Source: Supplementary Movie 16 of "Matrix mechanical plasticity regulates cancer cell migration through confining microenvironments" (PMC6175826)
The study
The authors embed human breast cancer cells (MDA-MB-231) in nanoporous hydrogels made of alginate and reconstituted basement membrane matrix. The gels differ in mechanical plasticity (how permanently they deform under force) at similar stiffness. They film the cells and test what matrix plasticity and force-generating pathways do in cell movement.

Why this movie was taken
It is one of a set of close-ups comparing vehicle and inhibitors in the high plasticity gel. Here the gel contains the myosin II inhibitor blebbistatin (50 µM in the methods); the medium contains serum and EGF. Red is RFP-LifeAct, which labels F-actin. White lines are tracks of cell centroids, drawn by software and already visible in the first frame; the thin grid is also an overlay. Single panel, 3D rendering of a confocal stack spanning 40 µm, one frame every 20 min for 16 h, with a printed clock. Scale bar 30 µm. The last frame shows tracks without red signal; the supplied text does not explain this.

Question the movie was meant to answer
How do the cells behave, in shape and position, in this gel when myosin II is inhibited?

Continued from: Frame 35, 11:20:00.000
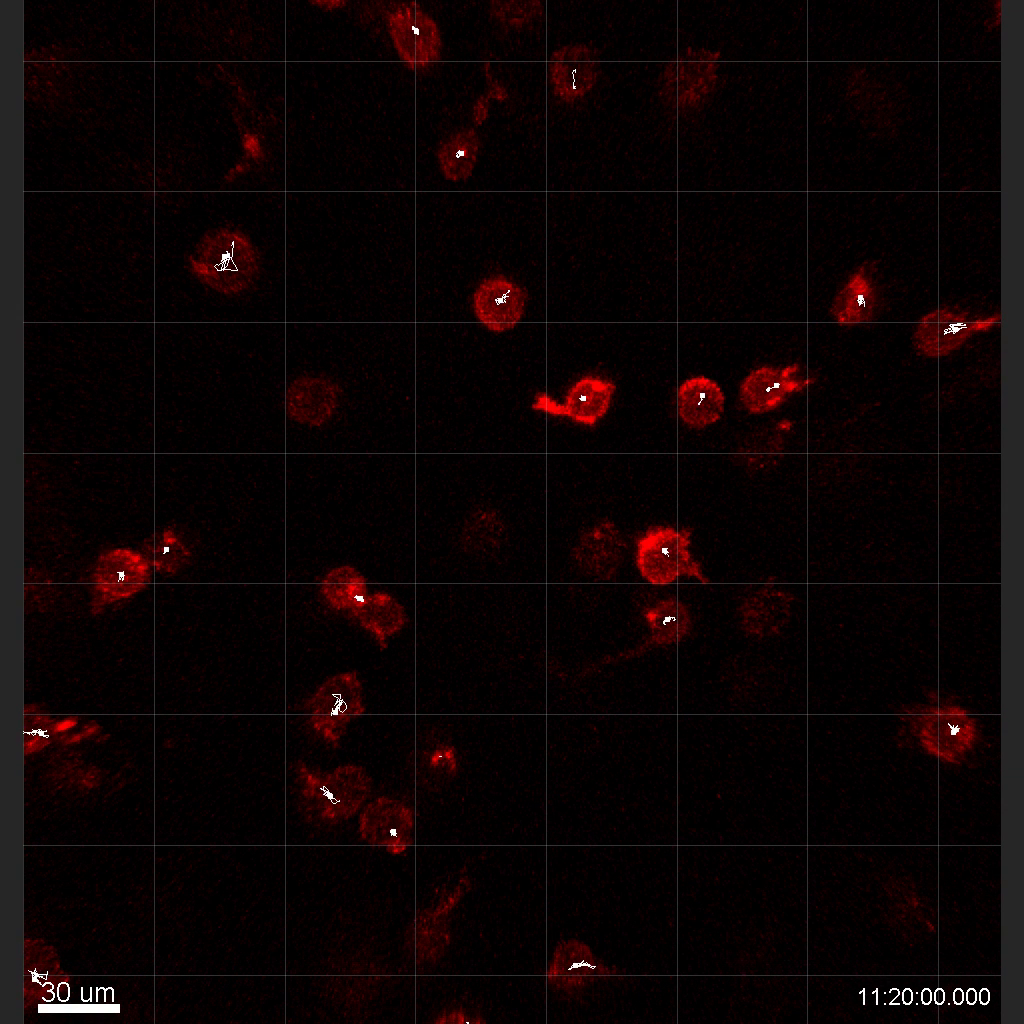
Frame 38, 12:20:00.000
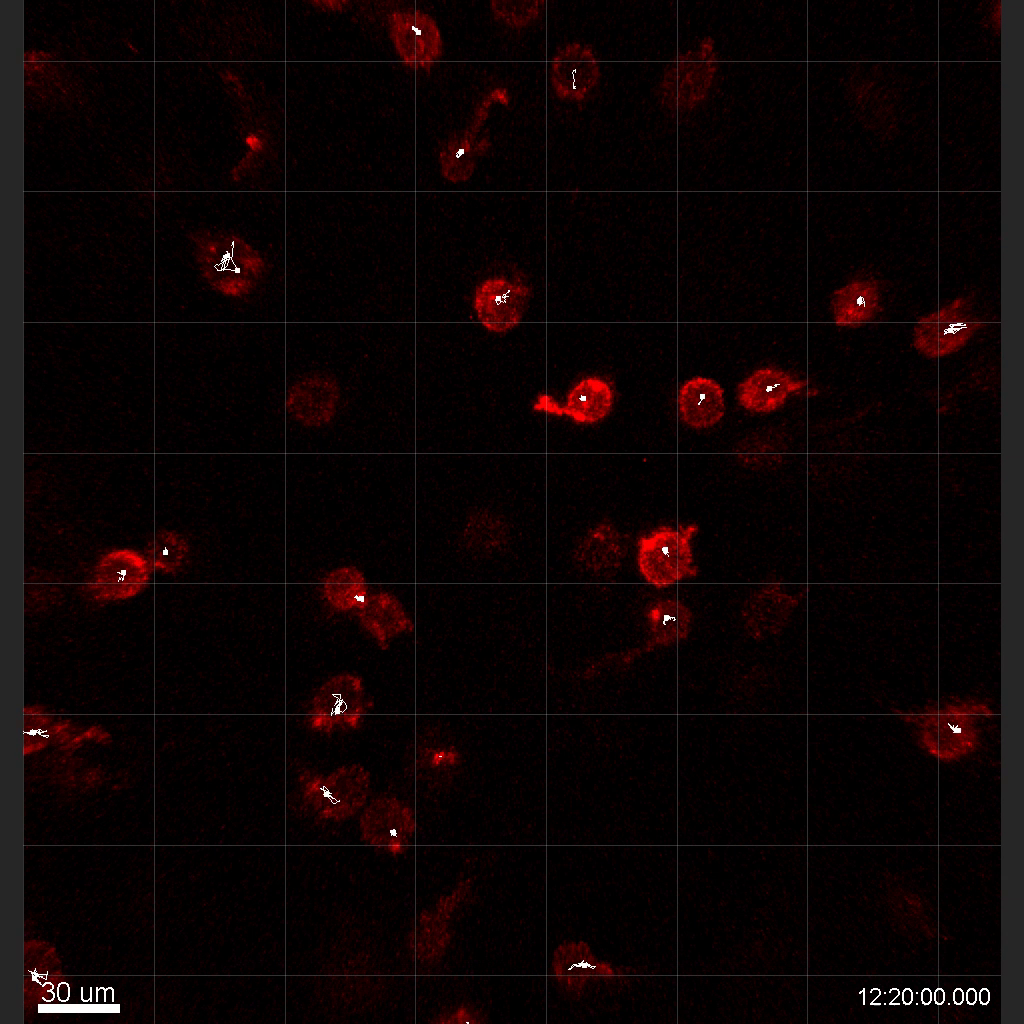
With myosin II inhibited, withdrawal now dominates among the protruding cells, and even established processes can be lost. The middle cell's surviving process, which I took as a hint of site memory, shortens by about half within 20 minutes and is barely a nub by 12:20, while small spikes come and go along the same flank. That weakens site memory as a lasting property of the cell; any opening left in the gel could persist unoccupied, but the gel is unlabelled.

The tapered end of the cell at the upper right blunts to an F-actin cap by 11:40 and has rounded off by 12:20, leaving an oval body in place. The elongated cell beside it thins its regrown process from 11:40 and has lost most of it by 12:20. Actin disassembly outpacing assembly probably drives these losses, with membrane tension or residual motor activity helping.

Other processes hold. A small cell near the top has kept a process reaching roughly 20 µm since 0:00; it does not lengthen now, but F-actin gathers at its tip and along its shaft. The cell at the right end of the central row thins its forked protrusion into one slender process. Neither body follows, nor does the brightest cell's.

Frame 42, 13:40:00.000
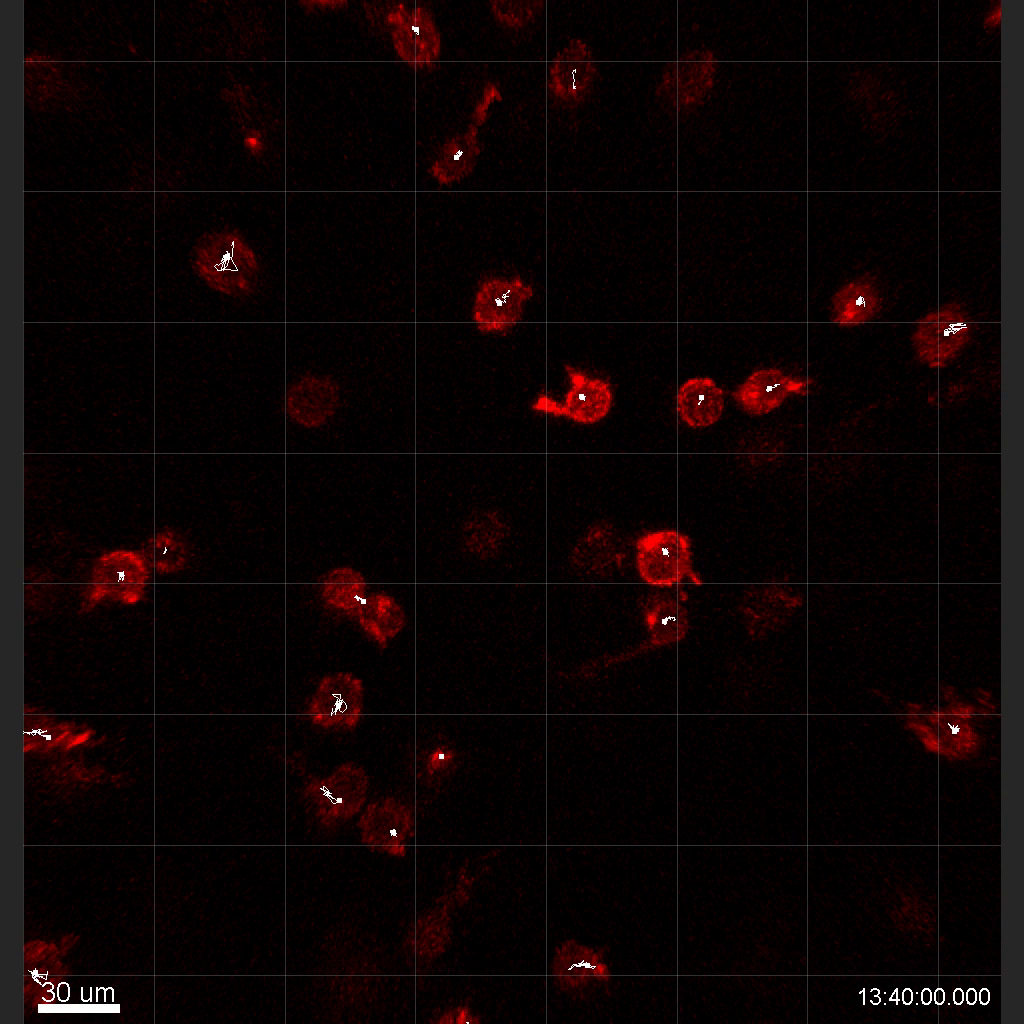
With myosin II inhibited, the withdrawal that dominated earlier gives way to new protrusion, so that lull was not exhaustion of the actin machinery. The brightest cell shows the sequence best: F-actin gathers in its upper cortex by 12:40, fine spikes appear there by 13:00, and a compact actin-rich protrusion about 7 µm long stands there by 13:40. Cortical assembly probably precedes and pushes out the new process. It starts close to where the side spike was lost about three and a half hours earlier, so this cell too reuses a site. The original protrusion persists beside it, so one stable process does not suppress another.

The middle cell moves its activity to its lower side. Its upper spikes shorten while one slender process lengthens to about 5 µm near the last nub, and from 13:00 to 13:40 a second thin strand crosses the gap to the small cell below, perhaps touching it, though overlap in depth could mimic contact. Regrowth near the nub makes some site memory plausible again, but a local actin nucleator or chance would look the same.

The small cell near the top keeps its roughly 20 µm process, and the upper-right cell stays nearly round. Neither the brightest nor the middle cell advances, so renewed pushing produces no migration.

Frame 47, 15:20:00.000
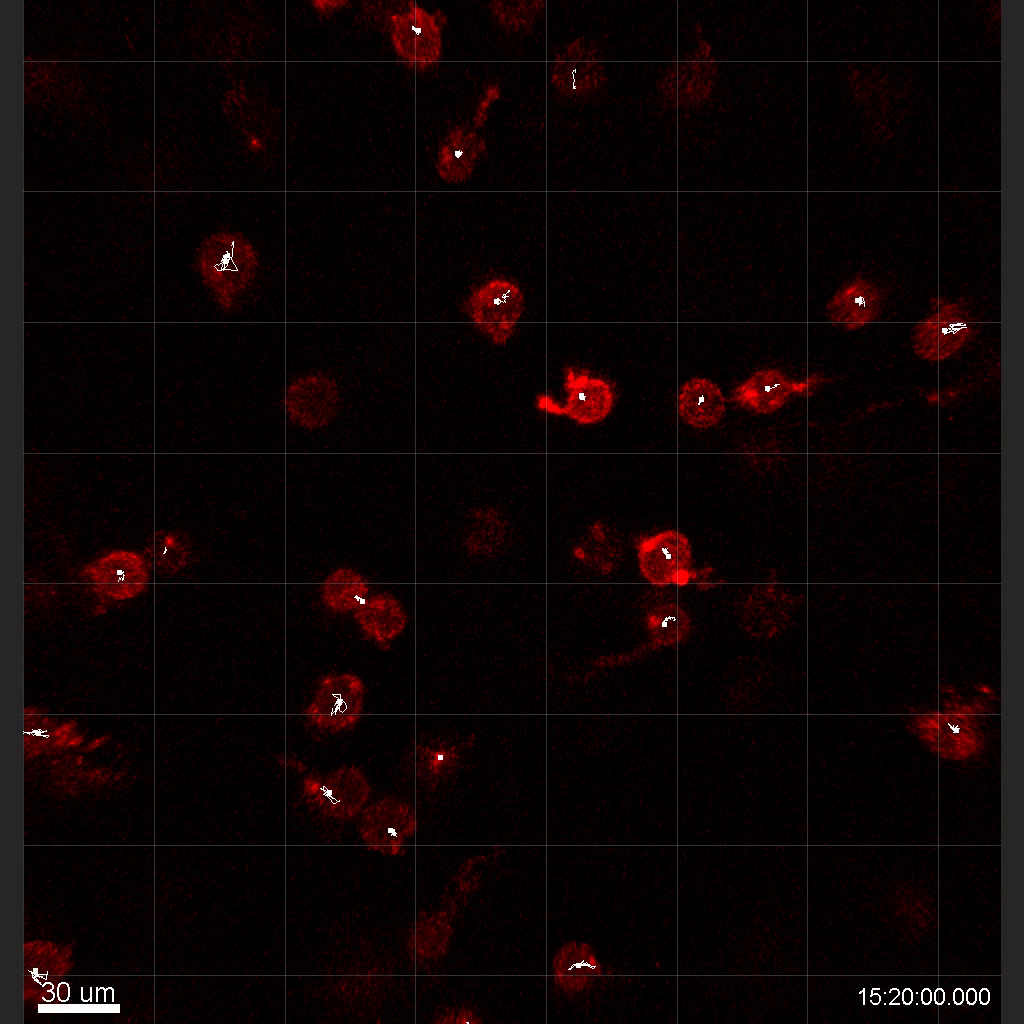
With myosin II inhibited, the middle cell intensifies actin assembly at a site it already occupies. The strand that bridged toward the small cell is gone by 14:00, while the slender process beside it keeps its length of about 5 µm through 14:20. A broader, ragged process replaces it on the same flank by 14:40. By 15:00 a compact F-actin knot sits at its base, about 5 µm across and rounder by 15:20, with faint strands reaching beyond it to about 9 µm from the cell edge. The knot probably reflects concentrated local assembly, though a collapsing process could also gather actin. A fresh bleb is less likely, since growing blebs start without F-actin and are powered by contractile pressure (PMC3989058). Repeated use of this flank strengthens site memory somewhat, without revealing its cause.

The cell at the right end of the central row concentrates F-actin opposite its existing process and stays two-ended, while a cell at far left trims its ragged lower edge. The brightest cell's two protrusions and the small cell's long process persist. None of these bodies advances, so late, vigorous actin remodelling remains uncoupled from migration.

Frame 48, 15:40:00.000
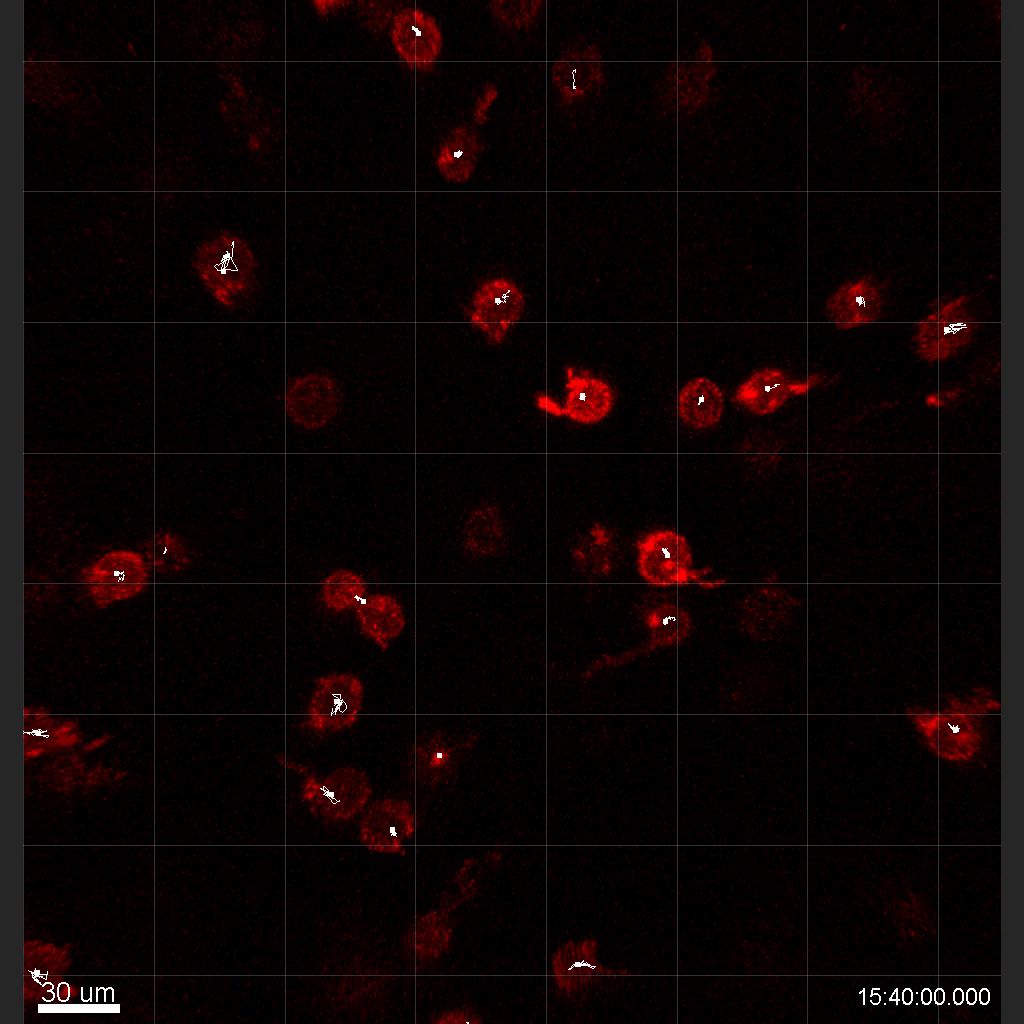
With myosin II inhibited, the middle cell turns its compact actin knot back into a slender process within 20 minutes. The knot loses its round outline and shrinks, while the faint strands beyond it become a brighter, forked extension reaching roughly 12–15 µm from the cell edge. This favours the knot as a base or store for renewed assembly over a process in terminal collapse, though F-actin could simply have been redistributed, or the process could have tilted within the projected depth. It also adds another round of growth from the same flank, still compatible with either a persistent opening in the gel or a local nucleator.

The brightest cell pares its newer, broad protrusion down to a narrow spike beside the lasting one, and the cell near the lower right edge keeps the two horns it has shown for about two hours. The small cell's long process and the F-actin spot in its body persist. None of these bodies visibly advances, so near the end of the recording polymerization still reshapes the cells without carrying them forward.

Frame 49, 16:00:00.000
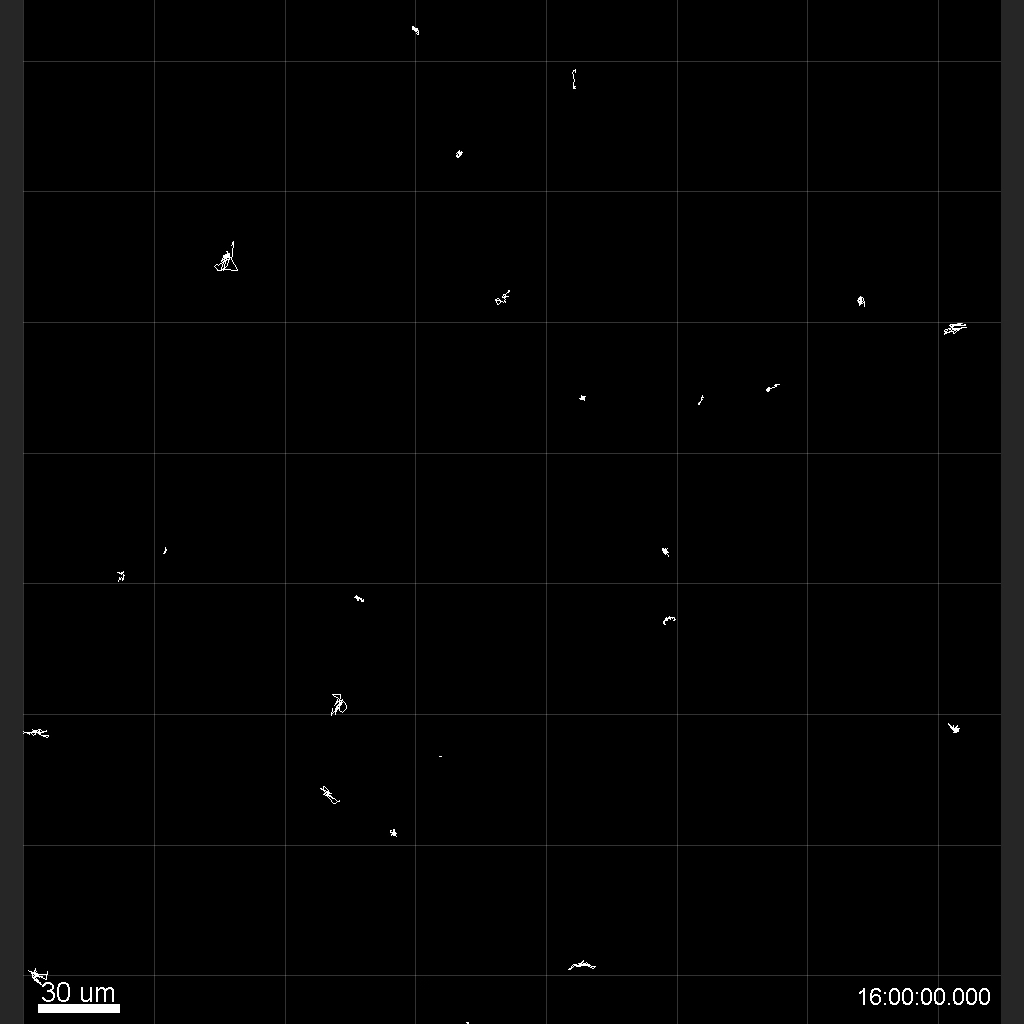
The final frame says nothing about actin at 16:00: LifeAct signal vanishes from every cell at once, which points to a missing image or a tracks-only rendering rather than synchronous F-actin loss or death. Protrusion was still active at 15:40.

The bare tracks do summarise movement with myosin II inhibited: the cells wander locally without migrating. Sixteen of 23 tracks cover nearly the whole recording, with a median span of about 4 µm and none above 9 µm. The brightest and middle cells wander over only about 2–4 µm, and the small cell with the long process over about 5 µm. The widest tracks, about 10–12 µm, follow cells for only part of the film and wander back and forth. Such reversals probably reflect shape change and centroid error; one track even sits between two adjacent cells.

In the companion vehicle movie of the same kind of gel, whole-length tracks have a median span of about 12 µm, and one cell follows its protrusion into the gel for about 40 µm, although many cells there also stay local. Polymerization thus sustains probing without myosin II activity, while body advance probably lacks contractile pulling or path-widening. One field per condition makes this comparison suggestive only.

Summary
In a nanoporous gel, a cell must open a path and then move its body into it. Actin polymerization can push out protrusions, while myosin II normally supplies contractile force. With blebbistatin already present at 0:00, most breast cancer cells were rounded, and some had processes that may predate the drug. LifeAct then showed continual F-actin remodelling. The middle cell grew a process of nearly 20 µm by 1:20, lost about half of it within 20 minutes, became multipolar by 4:40, simplified by 6:40, branched again by 8:00 and simplified by 10:00. Another burst came at about 10:40, withdrawal by 12:20, regrowth by 13:40, and an actin knot at 15:00–15:20 that became a slender process by 15:40. The brightest cell's main protrusion stayed about 12–15 µm long from 1:00 to 15:40. Neither body followed. Myosin II inhibition therefore left probing active but uncoupled from migration, probably through weak pulling or failure to widen a path. Neither force nor gel deformation was imaged. In breast cancer spheroids, blebbistatin cut matrix pulling and invasion by about 90%, but there it also suppressed protrusions (PMC10605924), unlike here.

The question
With blebbistatin present, most cells stay rounded or oval and hardly migrate, yet several repeatedly extend, branch and withdraw actin-rich protrusions. The movie answers this descriptive question clearly for the visible, tracked cells. Shape changes are best seen at 1:20, 3:00–4:40, 10:20–11:20 and 15:00–15:40. Tracks covering nearly the whole film span a median of about 4 µm and never more than 9 µm; seven of 23 tracks cover only part, and some cells carry none. In the vehicle movie the median span is about 12 µm and one cell moves about 40 µm along its own protrusion, though many vehicle cells also stay local. That supports a role for myosin II in moving the body, but one field each, and one drug, cannot prove it.

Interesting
Some protrusion sites last or recur. The brightest cell's main site persists throughout and its side protrusion restarts near the spot lost by about 9:20; the middle cell regrows near its lower flank; an elongated cell at the upper right edge regrows a lost process in nearly the same direction. The gel may retain an opening, or adhesions or nucleators may persist. Recurrence is fairly certain, its cause is not. Track embedded beads and adhesion markers, and compare low-plasticity gel.

Two small cells keep long processes from 0:00: roughly 30 µm below the middle cell and 20 µm near the top. Microtubules may support them, as they do long protrusions of breast cancer spheroids (PMC10605924), or the cells may be unable to retract them without myosin II. Around 8:20–8:40 the lower cell also gathers a lasting F-actin spot in its body. Persistence is clear, the mechanism a guess. Label tubulin, depolymerize microtubules, and sever the process by laser.

Cells at the far left and right edges show parallel F-actin streaks for much of the film. They may be protrusive or contractile bundles, but even background noise is stretched outward from the field centre there, so depth smear in the 3D rendering could align them. I am unsure they are bundles. Inspect single optical sections, then label fascin and phosphorylated myosin light chain.

